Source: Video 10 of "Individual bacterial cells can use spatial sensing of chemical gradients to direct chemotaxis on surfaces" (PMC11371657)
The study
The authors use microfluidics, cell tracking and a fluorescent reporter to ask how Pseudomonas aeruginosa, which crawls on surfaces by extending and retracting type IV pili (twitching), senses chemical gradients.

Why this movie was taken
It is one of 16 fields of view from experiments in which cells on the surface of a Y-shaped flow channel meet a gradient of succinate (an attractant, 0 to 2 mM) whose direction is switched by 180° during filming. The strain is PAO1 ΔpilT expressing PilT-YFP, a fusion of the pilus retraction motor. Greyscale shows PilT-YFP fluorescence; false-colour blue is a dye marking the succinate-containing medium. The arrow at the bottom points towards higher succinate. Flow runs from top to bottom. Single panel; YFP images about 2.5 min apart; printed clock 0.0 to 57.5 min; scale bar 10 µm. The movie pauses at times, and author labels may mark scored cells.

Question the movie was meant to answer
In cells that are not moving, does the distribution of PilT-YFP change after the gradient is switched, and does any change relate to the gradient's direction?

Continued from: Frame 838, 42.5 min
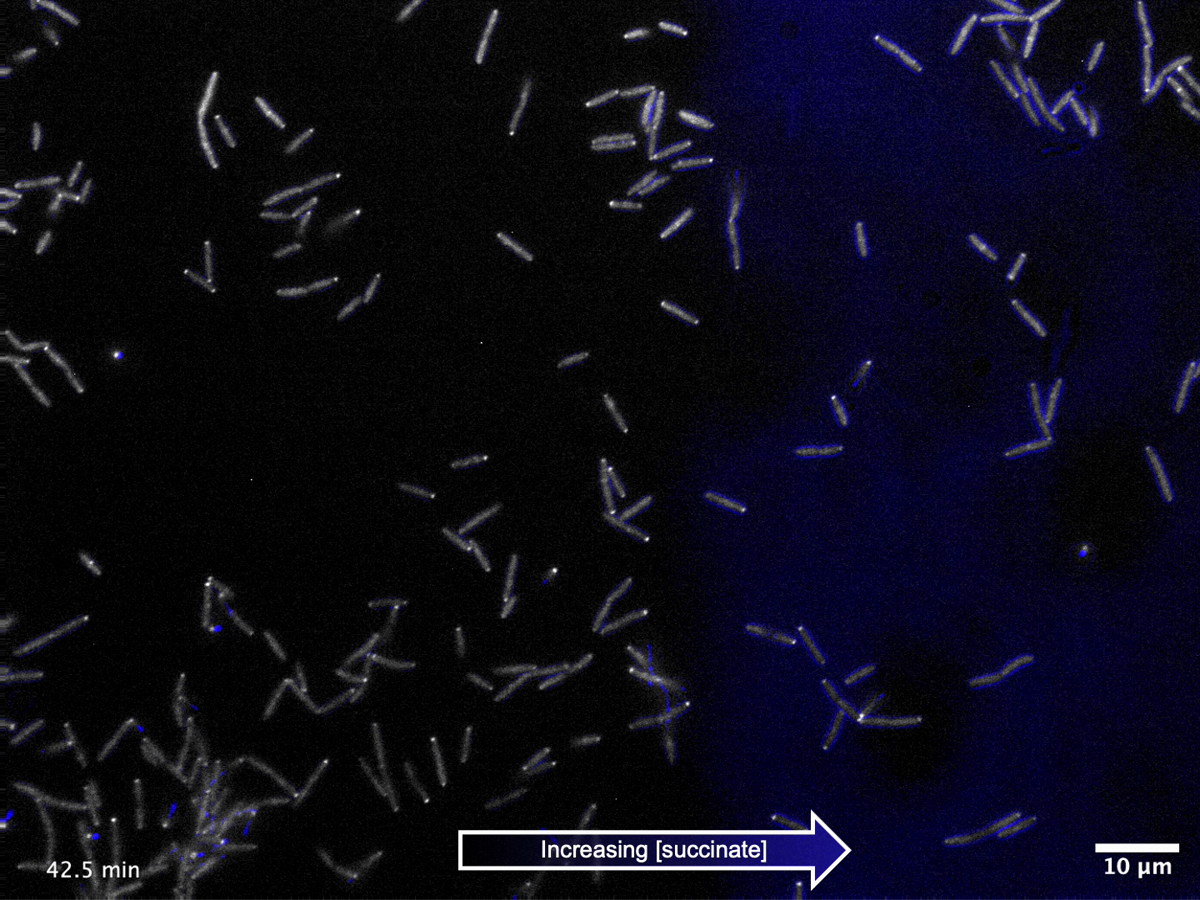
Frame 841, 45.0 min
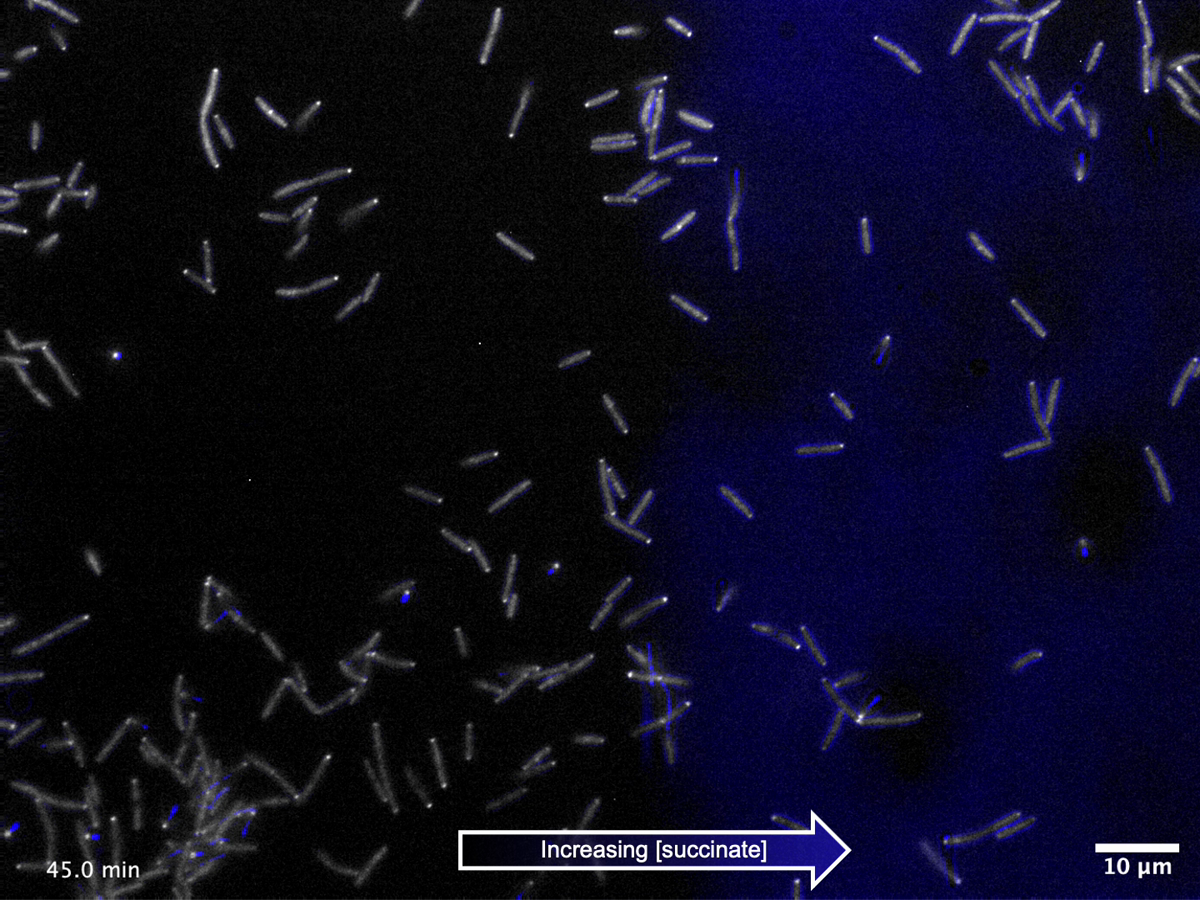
Redistribution of PilT-YFP continues in cells that hold still. The up-gradient pole of cell 7 now reaches nearly twice body brightness. In the dyed medium an unmarked rod lying along the gradient gains a distinct spot at its up-gradient end, where the pole had matched the body. Faint cell 9 also brightens at the pole facing succinate. Cells 7 and 9 saw succinate fall and the unmarked rod saw it rise, so a change over time alone does not readily explain the shared direction.

Twitching on the succinate-poor side is also biased toward the new gradient. Cell 11 leaves its small group and advances about 5 µm. Until 40 min it was tilted, with its bright anchored pole down-gradient; that spot is gone since it settled flat, and it now crawls with the opposite end leading and no obviously brighter pole. Spot brightness therefore does not always predict which end pulls. Cell 13 follows its bright up-gradient pole for about 2–3 µm. These moves also go upstream, but their sideways component is opposite to that before the switch, which steady flow would not readily explain.

Attachment keeps turning over: one half of long cell 5, probably after division, leaves the rich side.

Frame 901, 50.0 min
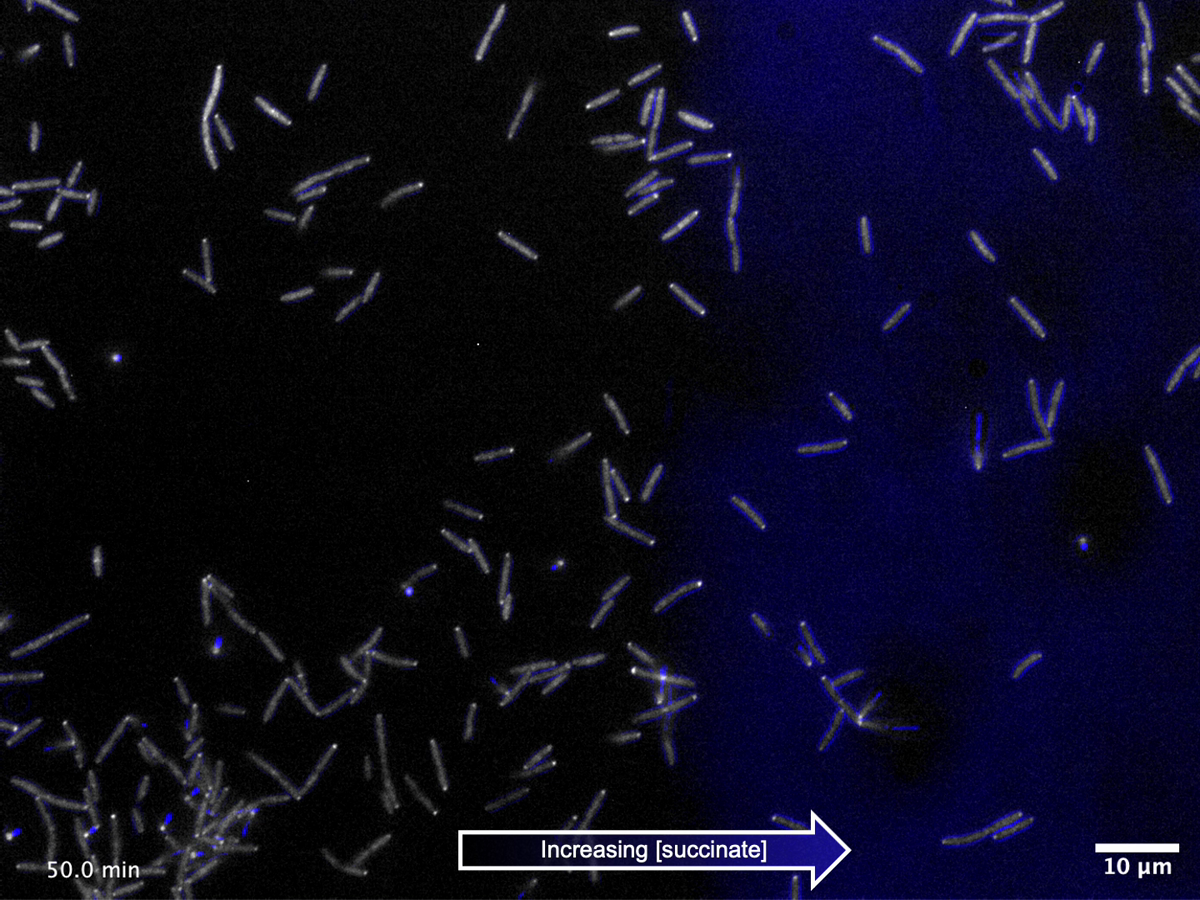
Stationary cells continue to polarise toward the new succinate stream about 17 min after the reversal. In cell 6 the up-gradient pole now stands at about twice body brightness while the other end has no spot. In cell 4, nonpolar at first and in dyed medium, that pole is now clearly brighter than its partner. The change is a gradual build-up at one end in a cell that stays put, not an all-at-once exchange.

Motile cells on the succinate-poor side crawl toward succinate more strongly than before. Cell 11 covers another 9 µm or so, and a rod above it advances about 9 µm, mostly after 47.5 min. Both also travel upstream with blurred, probably lifted trailing ends, so flow may help orient them. A third rod is more telling: it moves about 5–6 µm up-gradient but slightly downstream, its bright PilT-YFP pole leading, as expected if pilus retraction pulls toward succinate.

A long rod farther from the band divides, adding young poles whose PilT pattern need not reflect the gradient. In the dyed medium two tilted cells settle flat, one near-upright cell appears and two rods disappear, so attachment keeps turning over.

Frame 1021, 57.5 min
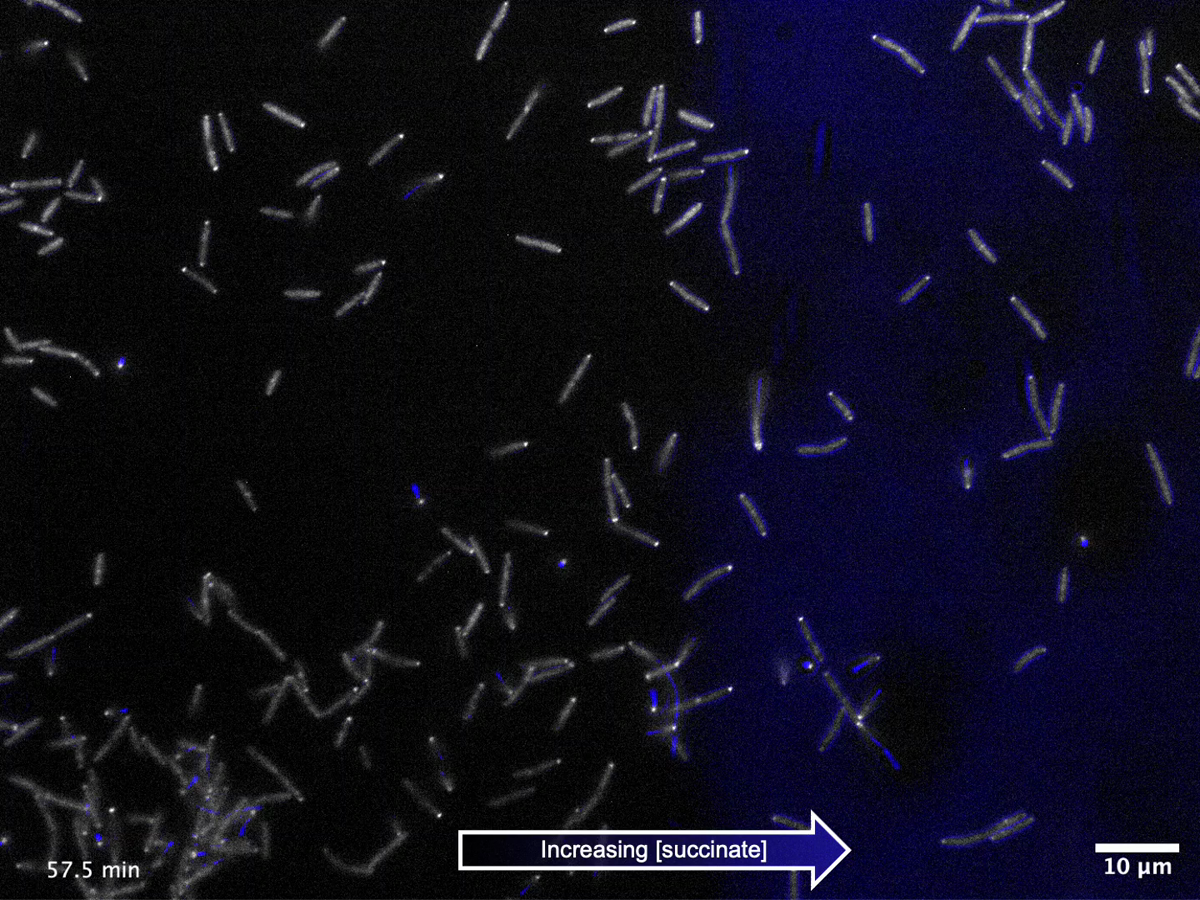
Repolarisation in cells that stay put is now plain. Cell 12 completes a true exchange: its old up-gradient spot is gone, and since 52.5 min the opposite pole, facing the new succinate, carries a spot at about 1.5 times body brightness, with only a few micrometres of creep. Cell 1, nonpolar at first, now has its brightest spot at the up-gradient end. Among 17 nearly stationary rods that can be followed after the switch, 7 have shifted PilT toward the new succinate side and none clearly away. Before the switch, shifts in a similar sample went both ways. Cell 3, which touches its neighbour, remains the counterexample.

Crawling still favours the new gradient. The rod that moved up-gradient but slightly downstream covers about 8 µm more with its bright pole leading, so upstream guidance cannot explain it. Two bright-tipped rods at the dye edge advance about 3–4 µm into dyed medium. By contrast, cell 11 settles its blurred end and climbs about 9 µm almost straight upstream, so flow probably explains much of its path.

One half of a long, probably divided rod leaves the poor side, while a tilted cell lands at the dye edge with a bright anchored pole.

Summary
Surface-attached *P. aeruginosa* crawl by extending polar type IV pili and retracting them with PilT. Here PilT-YFP marks where the motor gathers, not whether pili are working. At 0.0 min many cells already carry the motor at one or both poles, with at most a weak bias toward succinate. From 2.5 to 27.5 min, isolated rods on the succinate-poor side and beside the steep band twitch up-gradient, usually with the brighter pole leading and often upstream. The dye edge begins to shift at 30.0 min, and the gradient has reversed by 32.5 min. One rod briefly continues in the old direction and stalls after about 37.5 min. From about 37.5–45 min, several cells that barely move lose PilT at one pole or gain it at the pole facing the new succinate stream, and more do so by 57.5 min. Crawling also turns toward the new succinate side by 42.5 min and continues. Division and turnover of attached cells go on throughout.

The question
Largely yes. Cell 12 exchanges its bright pole after the switch, cell 14 shifts its brighter spot, and cells 1, 4, 6, 7 and 9 build PilT at the new up-gradient pole. Cell 3 goes the other way, matching its "incorrect" label; the author labels a check of 15 marked cells "correct". In a wider sample of nearly stationary rods, 7 of 17 shifted toward the new succinate side and none clearly away, against shifts both ways (3 and 4 of 17) before the switch. Cells 1, 7, 9 and 12 saw succinate fall, whereas cell 4 and an unmarked rod in the dyed medium saw it rise, yet all built PilT toward succinate. That favours comparison between a cell's two ends over a response to change in time. The support is limited: pole intensities fluctuate before the switch (cell 12's old spot was already dimming, and cell 13 gained its new one by 27.5 min), the marked cells were chosen by the authors, touching or tilted cells are hard to read, and there is no no-switch control of equal length.

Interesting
First, division may create motor polarity without chemotaxis. Sister cells at 10.0 min carried PilT at opposite outer poles, while another rod gained a mid-cell spot at 25–30 min. New poles may load the motor at variable times. I am moderately sure of the spots, less of their cause. Imaging PilT-YFP with a division marker in uniform succinate would test this.

Second, flow probably steers crawling. Several rods climb upstream with blurred, apparently lifted downstream ends, including one moving almost straight upstream by 57.5 min. Flow is known to flip a pilus-anchored rod so that it twitches upstream (PMC6787227). I am fairly confident of the motion but less of the mechanism here. Varying shear without a gradient would test it.

Third, directed crawling was easiest to see on the succinate-poor side both before and after reversal, although still cells repolarised in both streams. High succinate might reduce motility without abolishing sensing, but crowding and uncounted selection could explain this, so confidence is low. Tracking isolated cells at several uniform concentrations, and in equal gradients on different backgrounds, would separate these.

